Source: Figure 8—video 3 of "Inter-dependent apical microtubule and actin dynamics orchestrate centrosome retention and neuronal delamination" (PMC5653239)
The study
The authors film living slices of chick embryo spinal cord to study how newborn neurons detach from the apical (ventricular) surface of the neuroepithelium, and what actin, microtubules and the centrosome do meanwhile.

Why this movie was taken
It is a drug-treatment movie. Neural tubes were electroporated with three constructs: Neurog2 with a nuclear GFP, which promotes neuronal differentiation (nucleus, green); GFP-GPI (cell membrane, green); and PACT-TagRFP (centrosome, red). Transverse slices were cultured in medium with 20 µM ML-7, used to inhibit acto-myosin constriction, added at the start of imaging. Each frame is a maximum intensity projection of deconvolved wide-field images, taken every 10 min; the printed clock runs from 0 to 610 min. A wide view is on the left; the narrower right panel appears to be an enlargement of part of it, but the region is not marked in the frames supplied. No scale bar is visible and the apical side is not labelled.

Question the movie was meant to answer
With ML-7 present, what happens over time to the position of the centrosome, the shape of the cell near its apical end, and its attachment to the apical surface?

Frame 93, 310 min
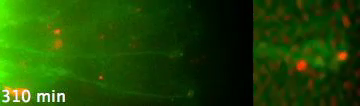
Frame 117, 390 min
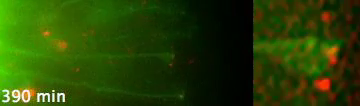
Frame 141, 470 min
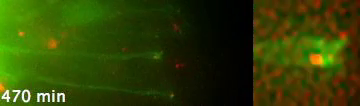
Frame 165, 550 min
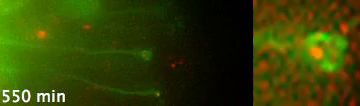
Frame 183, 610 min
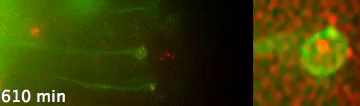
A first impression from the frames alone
The endfoot inflates into a nearly closed bulb instead of constricting. GFP-GPI shows a thin process end that is broad by about 310 min, funnel-like by 390 min, ring-like by 540-550 min and nearly spherical at 610 min. The process behind it stays thin and no tip is seen to separate. Reduced myosin contractility would be expected to prevent narrowing, but sustained inflation also needs a source of volume and membrane. Possible sources (inference) are cytoplasmic pressure into a weakened cortex, continued apical membrane delivery without shedding, or a vacuole. Damage or a retraction bulb remains possible.

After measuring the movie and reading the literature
One drug-treated endfoot swells into a bulb
In one of two process ends followed in an ML-7-treated chick spinal cord slice, the inner tip of the cell swelled into a membrane-rimmed bulb between about 6 and 10 hours, but no control film lasts long enough to say whether the drug caused it.

No movie supplied can test what caused this event: there is no vehicle film, and no second ML-7 film, beyond 380 min, and no death or volume marker. What follows is one cell.

Newborn spinal neurons normally narrow below the apical tip, cut it off and withdraw. Here, under ML-7, one of the two process tips I could follow swelled instead. Its half-height width went from a median 6 px at 200-290 min to 9 px at 500-600 min, while the neighbouring tip, in the same drug and frames, stayed at 5 px. In the enlargement it becomes a rimmed sac, 39-52 px across at 560-610 min, roughly 5-6 um by the paper's scale bars. The stalk stays thin and no tip is seen to separate.

The first reader's picture needs narrowing. The wide panel shows no broadening at 300-340 min (4 px, its minimum); it is clear from 350-390 min. Growth is uneven: area at 370-390 min equals that at 450-550 min, and the shape switches between oval and round. GFP relative to the lower tip rises to about 2.0 at 400-490 min but then falls to 1.6 as the bulb enlarges, and was 1.0 at the start, so continuous membrane addition is not shown. The PACT spot moves from the apical edge to mid-bulb after 390 min, but its identity is uncertain. Attachment cannot be judged: both tips recede from the tissue glow together.

Weak contractility as a permissive cause is plausible. The paper found no constriction in 19 of 25 ML-7 cells, and ROCK inhibition enlarges neuroepithelial apices in mouse (PMC6633395). Against it, the neighbour did not swell, the other ML-7 tip did not lastingly widen (8, 7, 10, 7 px by quarters), and one taxol tip widened without ML-7 (10 to 13 px). A water-control process bulged before withdrawing. Non-specific late swelling is therefore at least as likely. The only long film without ML-7, after centrosome inactivation, shows broad endfeet but no sac.

The source paper shows this endfoot in Fig. 8C only to 6 h, already somewhat broadened, and does not describe the sac. What is left as new is a single late bulb. I class it as a new case of a known kind, of low interest until ML-7 and vehicle slices are filmed past 8 h with washout, volume and death markers.

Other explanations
1. Non-specific late swelling, retraction or degeneration bulb, about 45%. For: 1 of 2 tips, late onset, irregular shape; both tips recede from the tissue glow; a water-control process bulges behind the abscission site at about 280-330 min before withdrawing; a taxol tip widens. Against: the bulb shows no fragmentation and no selective withdrawal to 610 min. No death marker, so untested.
2. Stalled abscission with inward centrosome movement as the main event, about 10%. For: PACT spot position. Against: other red specks, stretched red display, growth past a fixed spot.
3. Projection of another cell or a mitotic outline, about 4%. For: maximum projection; rounded cells do appear at the surface. Against: the bulb stays on the tip for over 3 h, grows out of it, and is much smaller by eye than the rounded cell at 170 min.
4. Display stretch, bleaching or focus alone, about 1%. Against: lower tip unchanged in the same frames. For: red display background rises from 2 to 95.
5. A vacuole in the endfoot is a form of 1 or of the ML-7 reading and cannot be separated with a membrane label alone.

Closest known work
Nearest opened besides the source: PMC6633395 (passages read). Same: reduced contractility gives larger neuroepithelial apices. Differs: mouse, ROCK inhibitor, en face area, many cells; no bulb on a thin process.
PMC5653239 (source, opened): same cell, lack of constriction and abscission to 6 h. Left as new: the later bulb, in one cell.
PMC7252506 (opened): cilium in the same chick system; no match for ML-7, blebbistatin, bulb or swelling.
PMC4066580 (requested from memory as Das and Storey 2014): not in the open collection, so untested.
Not opened, title or abstract only: PMC9974137 (myosins in radial glial basal endfeet), PMC7006274 (ML-7 toxic to HL-60 cells); PMC8995095 (chick endfoot protrusions).

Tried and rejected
First width script was unreliable on the lower tip (8-19 px, haze and frame border); replaced by a local half-height contour. Automatic tracking lost the DMSO tip; that row was discarded. Absolute brightness was not used because the display changes. Attachment was not inferred from the glow edge. Steady inflation and onset at 310 min were rejected as descriptions. A mitotic or second cell was rejected by eye on size and continuity. Seven literature searches found no direct match. This replaces my earlier wording that eight searches were planned.

